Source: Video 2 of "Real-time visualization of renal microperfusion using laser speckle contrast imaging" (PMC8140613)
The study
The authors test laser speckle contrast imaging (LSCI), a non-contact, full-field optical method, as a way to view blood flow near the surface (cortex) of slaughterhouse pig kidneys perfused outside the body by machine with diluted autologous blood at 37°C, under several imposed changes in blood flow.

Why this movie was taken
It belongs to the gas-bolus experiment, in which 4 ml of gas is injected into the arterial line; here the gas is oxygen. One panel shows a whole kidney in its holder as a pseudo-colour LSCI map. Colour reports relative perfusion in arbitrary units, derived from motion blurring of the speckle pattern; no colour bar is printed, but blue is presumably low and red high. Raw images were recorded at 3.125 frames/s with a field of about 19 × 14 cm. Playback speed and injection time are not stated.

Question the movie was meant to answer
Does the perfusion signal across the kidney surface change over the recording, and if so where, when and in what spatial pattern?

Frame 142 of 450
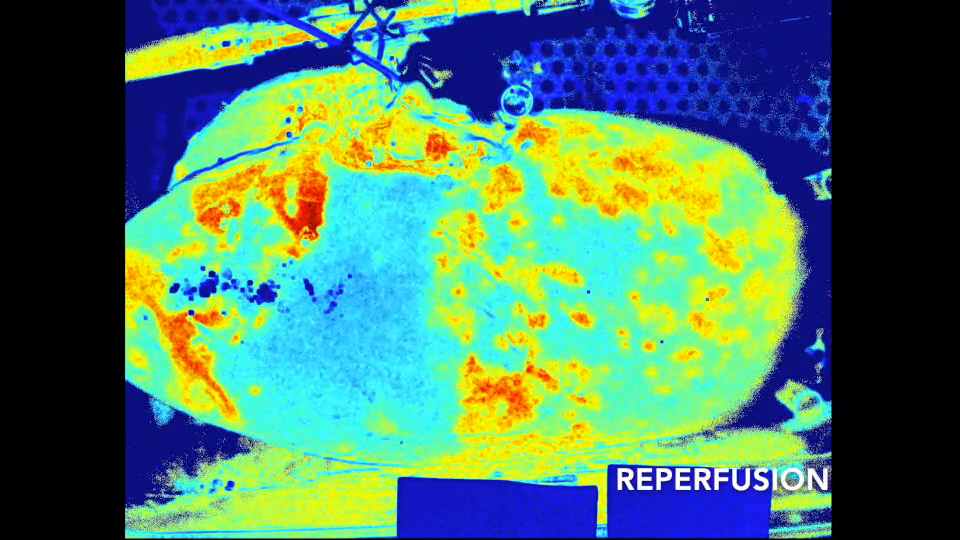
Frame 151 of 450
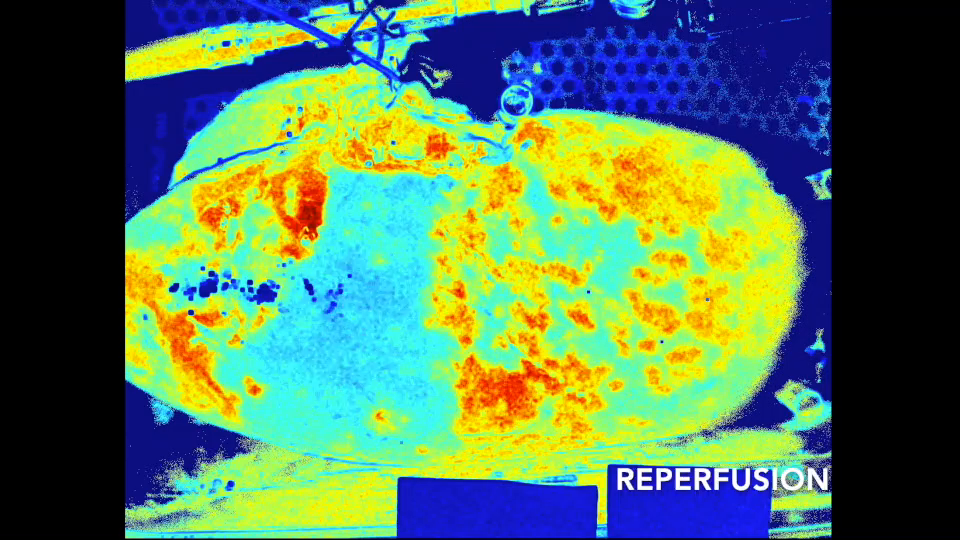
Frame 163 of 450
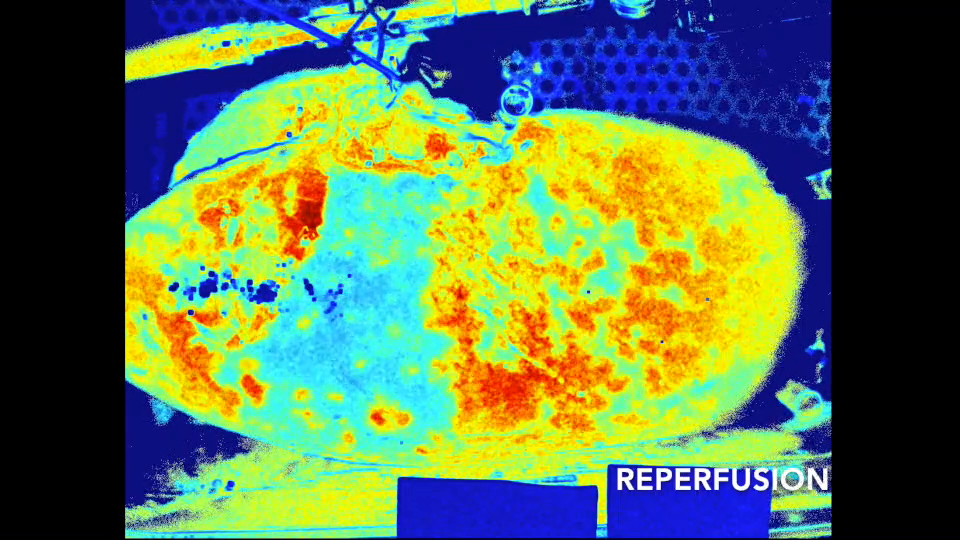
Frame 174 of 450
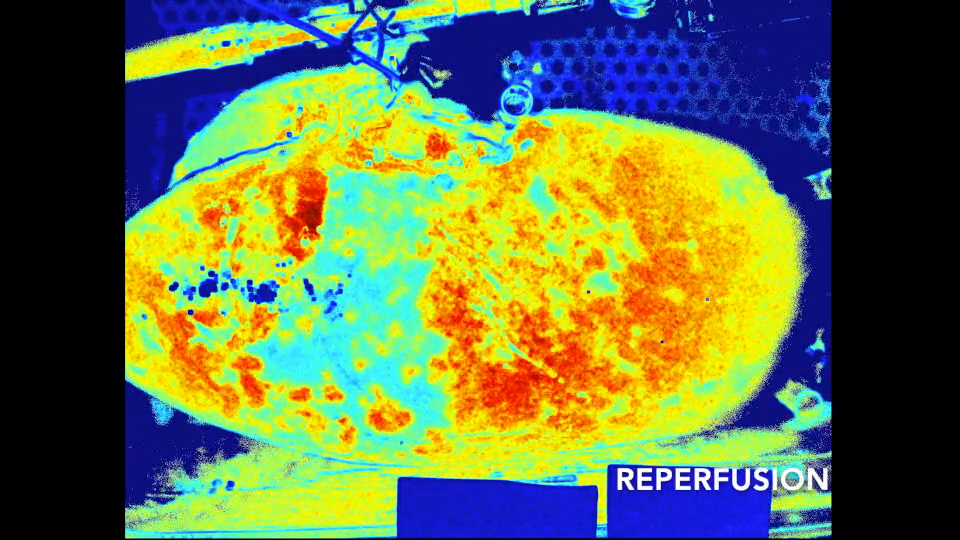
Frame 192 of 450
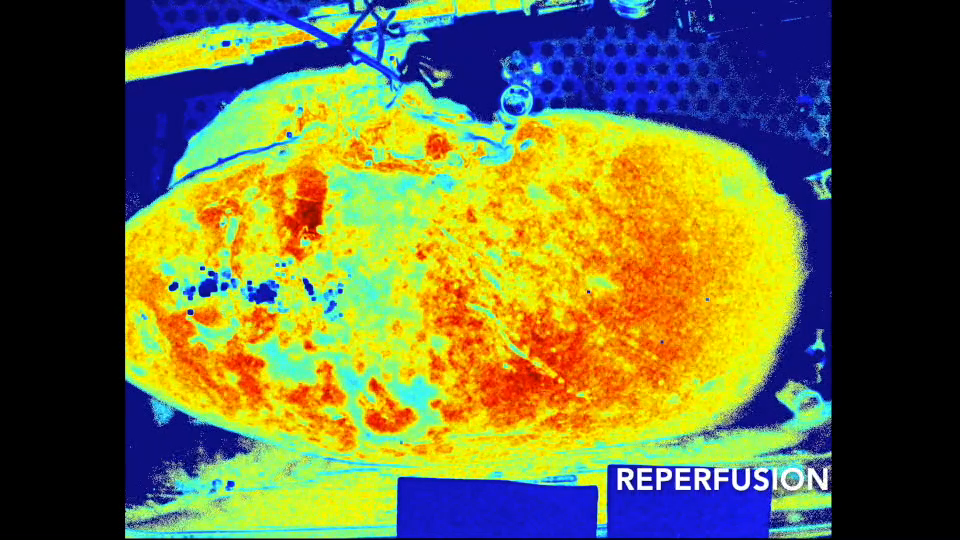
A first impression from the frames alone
A whole territory lags behind a nearly straight border, then repeats the same mosaic refill later. Seen: by frames 142-151 the larger pole is full of open patches up to a sharp, nearly straight line, beyond which the mid-kidney stays near minimum. From frame 163 the mid-kidney fills from its own internal foci while the line barely moves. Inference: this is a border between larger arterial branches, and the lagging branch held more gas or had less driving pressure. Filling from within suggests little collateral supply across the line. Whether buoyancy, branch anatomy or resistance sets the lag is unknown.

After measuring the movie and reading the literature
Gas-blocked kidney refills in arterial zones
In one perfused pig kidney given one oxygen bubble, the middle zone refilled later than its neighbour across a sharp edge, and that edge closely matches the one seen when a single branch of the kidney's artery was blocked with a balloon.

First, what cannot be tested: the cause of the lag and whether it repeats. There is one gas bolus in one kidney; the other two movies contain no gas. A repeat, a rotated kidney or a recording without the catheter would be needed.

What is seen is clear. After 4 ml of oxygen the cortical signal falls, then returns as a mosaic. Half-recovery comes at frame 147 in the large pole and 173 in the mid-kidney; the mid side is later in 124 of 124 rows along the border. The step across it is near zero at the trough, 65 units at frame 160 and 6 by frame 300, so this is timing and not a fixed optical edge. The border is curved and lobed rather than straight, and the late zone is a middle band, as the far left pole has a median of 150.

The first reader asked for selective dye. Video 1 comes close: in the same kidney and pose (texture r=0.77), a balloon blocks the inferior branch and the large pole loses flow up to a sharp edge. That edge, laid unchanged on the refill map, separates early from late cortex with AUC 0.97, fits best at zero displacement, and holds in all four quarters of its length. A traced refill edge lies a median 2 px, about 1 mm, away. Against a stronger claim, position and gentle curvature do most of the work: a smooth curve explains 59% of timing variance, the lobed contour 61%. The lobes still agree better than shifted copies (r 0.51-0.53, shifted maximum 0.39). An earlier cruder trace agreed poorly. I conclude that the refill edge is this branch border in 1 of 1 kidneys.

The late zone fills from within: cortex near the line is later than cortex deeper in for 99 of 121 rows, and the nearest of 14 foci is 15 px away. The edge itself drifts about 5 px. Scant collateral supply is an inference that fits established end-artery anatomy.

Baseline flow is lower in the late zone but does not predict refill pixel by pixel. More gas there is plausible, unmeasured. The catheter, and two earlier ischaemic periods in the early branch, are a real confound.

The paper prints both edges in Figs. 5 and 6 without connecting them and plots only averages. That, plus the measured lag, is what is new; segmental end-artery supply is long known.

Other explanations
1. Fixed optical, colour-scale or capsule edge: about 3%. For: an 8-unit baseline step. Against: it vanishes at the trough and reaches 65 units.
2. Vascular border, but the LAG comes from instrumentation or history: about 30% as cause. For: the catheter was sutured into the inferior branch, no removal is described, that branch was made ischaemic twice before gas, and it is the earlier side. Against: the far left pole, outside the ballooned area, has median 150 v 147. A recording without a catheter is needed and not available.
3. Higher resistance or lower baseline flow in the mid zone: about 20% as cause. For: baseline is lower (162 v 180). Against: pixel by pixel baseline hardly predicts refill time (rho -0.03 overall; 0.16 and 0.11 within the two sides). Branch resistance itself was not measured.
4. Buoyancy: about 10% as cause. Kidney height and branch depth are unknown; needs a rotated repeat, not available.
5. Refill spreading across the line: about 5%. Against: tissue next to the line is later than deeper tissue in 99 of 121 rows. For: the edge does drift about 5 px toward the late side.

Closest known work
Nearest, opened: PMC8140613, the source. Same frames and both edges are printed; left as new are the measured match of the two edges and the timed lag of the middle zone.
PMC12287168 (passages read): ICG in pig kidneys, treats the renal artery as a functional end artery; differs: main-artery flow steps, no embolism, no border.
PMC7527108 (passages read): casts of sheep renal arterial segments, notes the pig differs; differs: anatomy only.
PMC11999844 (passages read): contrast ultrasound in machine-perfused kidneys; differs: imaging microbubbles, not occlusion.
PMC9755276 (passages read): speckle imaging of ex vivo pig kidney with local ischaemia; differs: no gas.
PMC5815532 (search opening only, not opened): branch clamping checked with ICG in patients; differs: no gas.
Nine searches showed no paper timing gas clearance by renal arterial territory; these cover open titles and abstracts only.

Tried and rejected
Fixed optical edge: rejected. Baseline flow as pixel-level predictor: rho -0.03, 0.16, 0.11. Order of flow loss: half-fall medians 65 v 67, within-side rho 0.15 and 0.01. Refill sweeping across the line: rejected. Row-by-row change-point edge: weak agreement (r 0.07-0.23) because it used an unconstrained maximum and jumped in the top rows; I replaced it after seeing that result, so the fixed-contour test, which traces no edge in Video 2, carries the weight. Lobes as the main evidence: narrowed, since a smooth curve fits nearly as well. Frame duplication: 300 of 450 frames unique, timing good to 1-2 frames. Not possible here: repeat bolus, rotated kidney, other gases, dye.

